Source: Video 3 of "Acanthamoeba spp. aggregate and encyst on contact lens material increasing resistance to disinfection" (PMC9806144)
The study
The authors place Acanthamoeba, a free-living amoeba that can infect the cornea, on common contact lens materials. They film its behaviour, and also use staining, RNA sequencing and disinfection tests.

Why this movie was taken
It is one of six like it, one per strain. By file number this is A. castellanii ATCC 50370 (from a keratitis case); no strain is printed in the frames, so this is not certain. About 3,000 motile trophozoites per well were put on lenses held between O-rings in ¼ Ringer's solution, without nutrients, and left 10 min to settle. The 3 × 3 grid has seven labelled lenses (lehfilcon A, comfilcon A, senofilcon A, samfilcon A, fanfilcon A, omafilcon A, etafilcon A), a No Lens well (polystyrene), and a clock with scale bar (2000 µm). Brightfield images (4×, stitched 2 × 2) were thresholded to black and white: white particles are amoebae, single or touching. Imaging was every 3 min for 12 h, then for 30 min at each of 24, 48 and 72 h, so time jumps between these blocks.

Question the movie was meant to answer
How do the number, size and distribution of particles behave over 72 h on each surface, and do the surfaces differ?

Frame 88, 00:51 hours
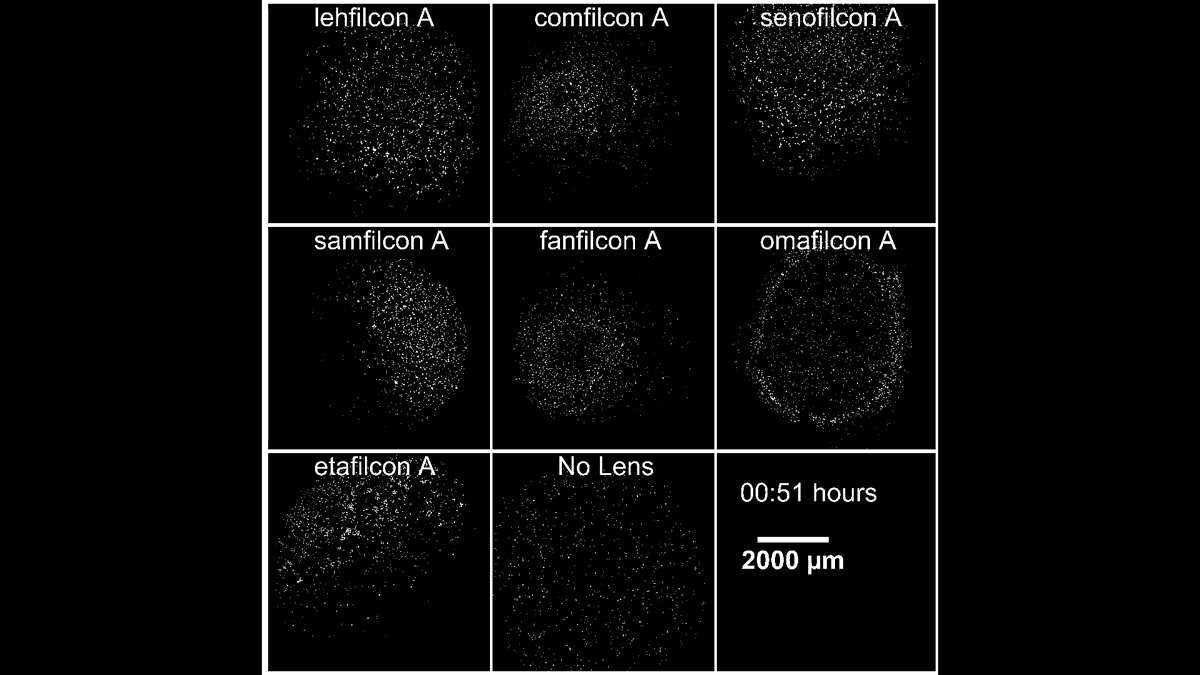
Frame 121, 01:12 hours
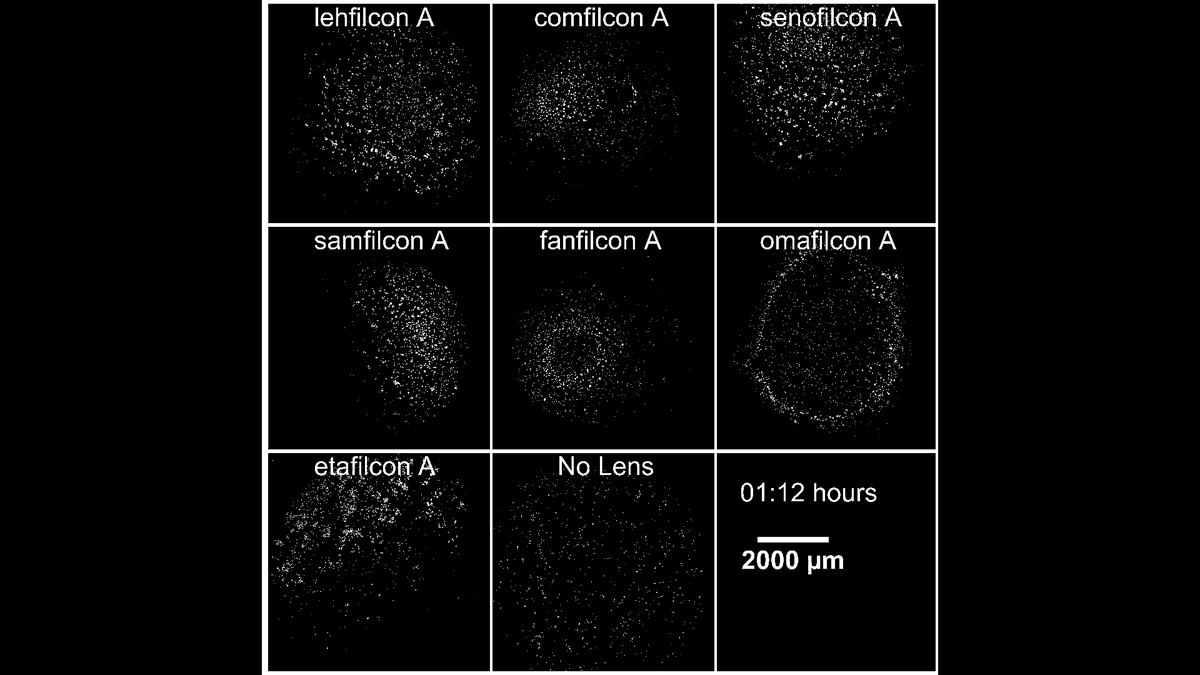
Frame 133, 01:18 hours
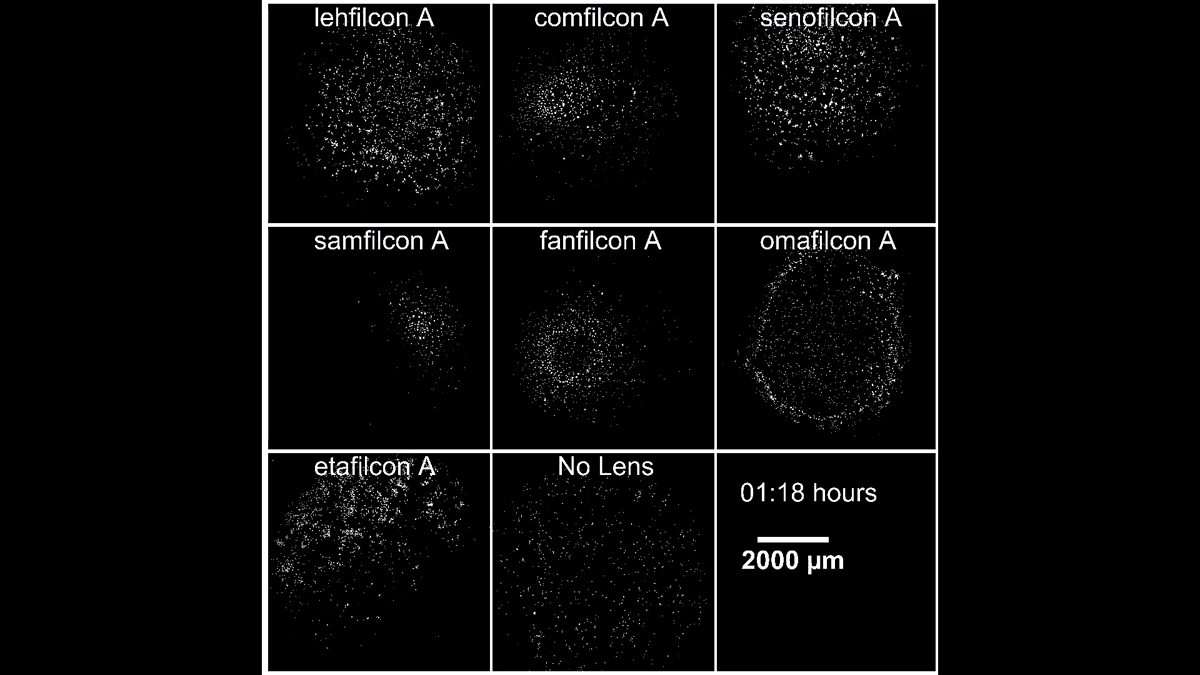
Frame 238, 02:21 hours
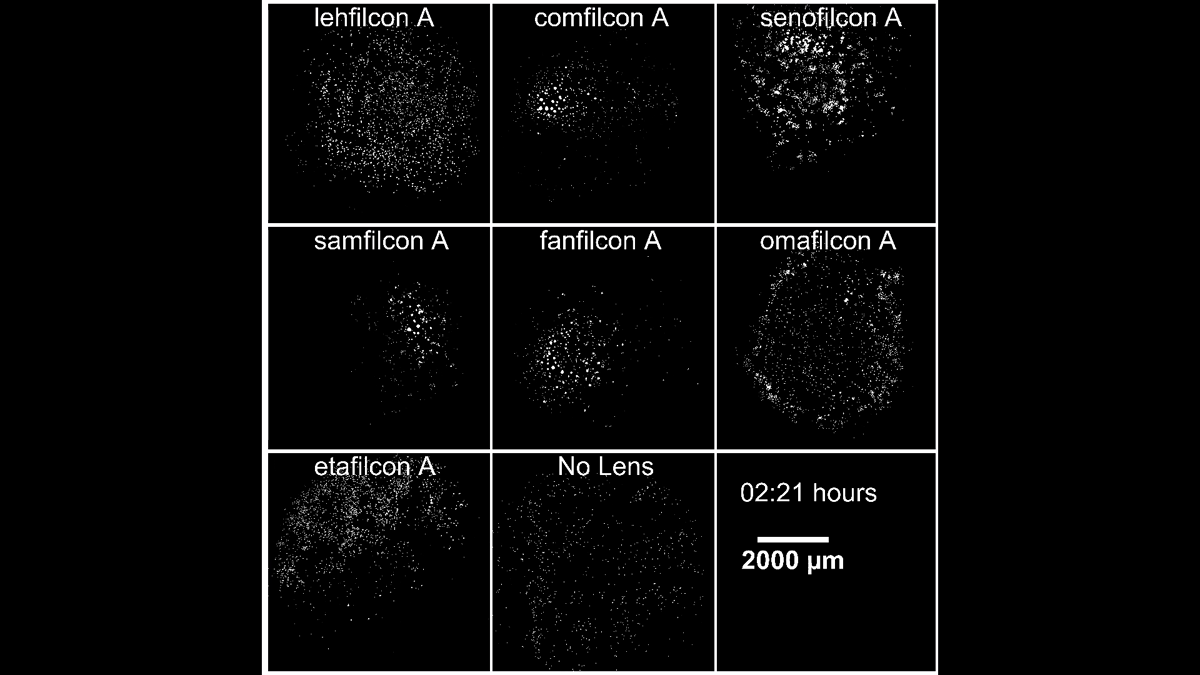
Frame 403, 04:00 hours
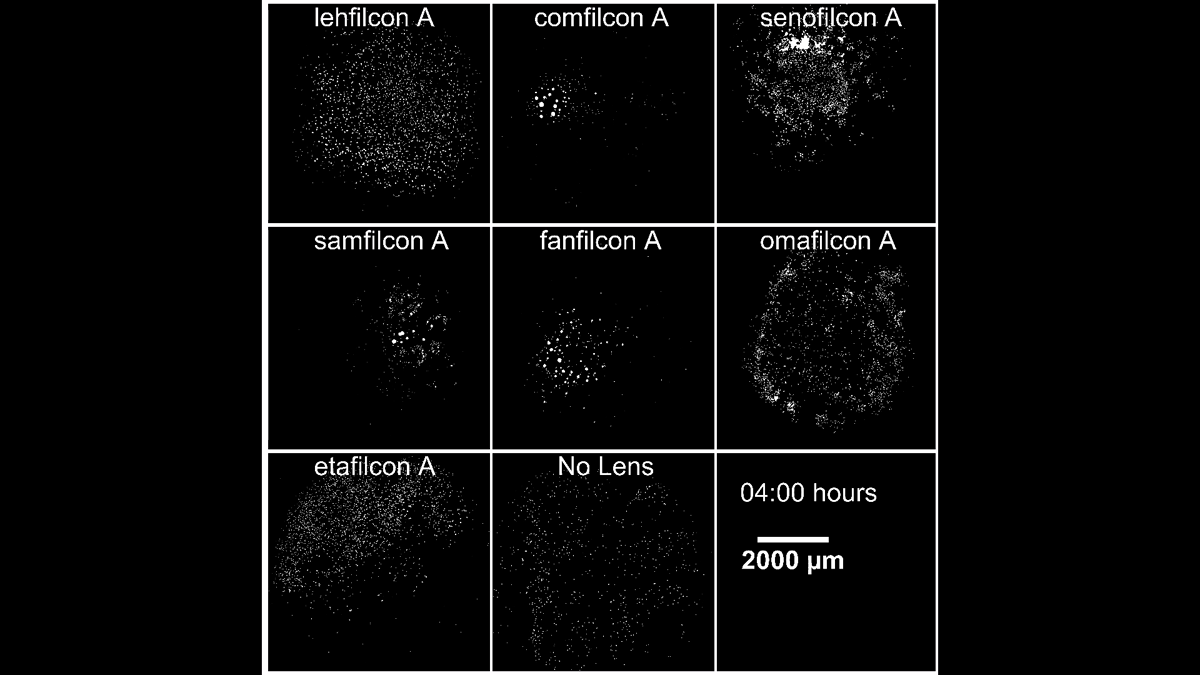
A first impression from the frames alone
A transient early wave of grouping around one hour reverses on some lenses and commits on others; the first lens to clump is not one that keeps clusters. Seen: etafilcon A cells form coarse, irregular groups by about 00:45-00:51, before comfilcon A or fanfilcon A form compact clusters. Lehfilcon A coarsens too, most at 01:09-01:18. Both then resolve into fine, spread particles between about 01:33 and 04:00, while comfilcon A and fanfilcon A cells become compact. Polystyrene shows no comparable wave. Inference: there may be a short cohesive or weakly attached phase after transfer to dilute salts, with fate decided between about 01:15 and 02:20 as cells either gain grip on the material or lock onto each other. Early aggregation would then be a poor predictor of the end state.

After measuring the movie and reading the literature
Amoebae briefly bunch, then spread on some lenses
In this movie amoebae on two lens materials bunched loosely for about an hour and then spread out again, a pattern seen in 5 of 12 wells of those two materials across six movies, while its cause was not tested and the first lens to bunch still kept its clusters in 4 of the 6 movies.

Three things limit this finding. Grip and cohesion, which the interpretation needs, cannot be tested on thresholded films. The reversing wave occurs in 5 of 12 wells of the two materials over six movies. And the lens that clumps first ends dispersed in only 2 of 6 movies.

What is seen in this movie is real. On etafilcon A, amoebae form loose groups: area-weighted particle size climbs from 2.1 to 8.7 px by 1.56 h and is 3.1 px at 4 h. Lehfilcon A does this more weakly, 2.0 to 5.3 to 2.9 px. Against random placement with the same area and local density, etafilcon A is 2.5-2.7 times too clumped at 0.9-1.6 h and lehfilcon A 1.9 times at 1.2 h; both are at chance by 4 h. Polystyrene is never above chance, and fanfilcon A exceeds it only later. White area and particle number grow as groups dissolve, which argues against defocus. However, etafilcon A has 7% and 12% steps in white area inside the wave, a pixel is about one cell, and raw images are missing.

Elsewhere, lehfilcon A in Video 1 peaks near 19 px at 1.1 h and falls to 2.5 px, with etafilcon A an hour later; etafilcon A in Video 6 rises to about 5 px and falls. Video 2 is weak. Lehfilcon A in Videos 4-6 shows none, and etafilcon A in Video 5 commits to one large cluster. There is no common decision window: omafilcon A here peaks at 3.8 h. Early size predicts late size inconsistently, from -0.89 to +0.86.

The best account, at about even odds, is pooling of poorly attached cells in low parts of the lens, ended by attachment and crawling. In Video 1 cells on lehfilcon A move about 0.65 mm to a ring, pack and spread back; main etafilcon A drifts less, and main lehfilcon A hardly at all. The paper describes cells walking down the bowl and rings caused by wrinkles. A substrate-dependent cohesive phase remains possible.

The paper, the nearest known work, reports early aggregation then deaggregation in strain 50703 and dispersal on omafilcon A in 30461. For 50370 its six-replicate counts show no dip on these two lenses, which speaks against a strong shared wave; its 0.5-1.0 h size baseline overlaps the wave and could mask it. Figures 1 and 6 were not opened because the call limit was reached. What is left as new is small: a brief, reversible grouping on lenses where this strain ends up single.

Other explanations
1. Substrate-dependent transient cell-cell cohesion (about 30%). For: 1.9-4.8 times random in 3 of 3 wells with an area-matched null. Against: no wave on polystyrene in 0 of 6 movies in the same medium, so salts alone do not suffice; absent or unclear in 7 of 12 wells; peak times differ.

2. Chance touching of crowded cells or very local pooling (about 10%). Against: more white area at 4 h, yet AWM is back at chance. For: with an earlier, not area-matched, 4-px kernel the excess shrinks (etafilcon A 8.0 v 4.6 at 1.2 h and 4.9 v 5.1 at 2.4 h; lehfilcon A 5.3 v 3.3).

3. Defocus or threshold change (about 10%). Against: area and number rise through the reversal; No Lens is stable. For: steps of 7% and 12% on etafilcon A inside the wave; no raw images.

4. A shared fate decision between 01:15 and 02:20: not supported. Main omafilcon A peaks at 3.8 h and Video 6 senofilcon A about 4 h before reversing; main senofilcon A clusters disperse after 12 h.

5. "The first lens to clump does not keep clusters" as a rule: came out against. The top lens at 0.5-1 h ends dispersed in 2 of 6 movies (main etafilcon A, Video 1 lehfilcon A) and keeps clusters in 4 of 6 (fanfilcon A in Videos 2, 4, 6; omafilcon A in Video 5).

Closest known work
PMC9806144 (source; opened) is the nearest. Same: early aggregation then deaggregation on some lenses, strain-dependent. Left as new: a roughly 1 h wave on the two lenses where this strain ends up single (2 wells here, 5 of 12 across strains), and that the size baseline overlaps it.

PMC8398851 (opened at keyword passages): same group, motility in Ringer's at 4×, recorded after 30 min adhesion on glass or agar; no grouping in the passages.

PMC12626805 (opened at keyword passages): genotype motility and encystment; matches only in its reference list.

PMC9965617 (abstract only): motility after disinfection.

PMC5340403 (title and opening only): adhesion-cohesion balance in liver organoids, the general principle in other cells.

Four limited searches; absence from print is not established.

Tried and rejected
- First measurement script timed out. First null not area-matched; replaced in a check, whose output was cut after Video 1 lehfilcon A. The other wells therefore rest on raw AWM or the unmatched null (Video 6 etafilcon A 5.3 v 3.2 at 1.2 h; Video 1 etafilcon A 8.0 v 5.0 at 2.4 h; Video 2 lehfilcon A 2.6 v 1.9).
- Fine/coarse density ratio rejected: it falls with density, and on lehfilcon A it barely showed the wave (1.53 at 0.60 h, 1.55 at 1.20 h, 1.25 at 4 h).
- Early v late rank correlation over 7 lenses (main, Videos 1, 2, 4, 5, 6): 0.5-1 h v 11-12 h -0.39, -0.89, -0.14, -0.18, -0.43, +0.86; 1-1.5 h v 11-12 h -0.14, -0.43, 0.25, 0.46, 0.32, 0.82. With n=7 most are indistinguishable from zero, and by 1-1.5 h four of six are positive. "Poor predictor" is thus weak, not general.
- Common peak time: not found.

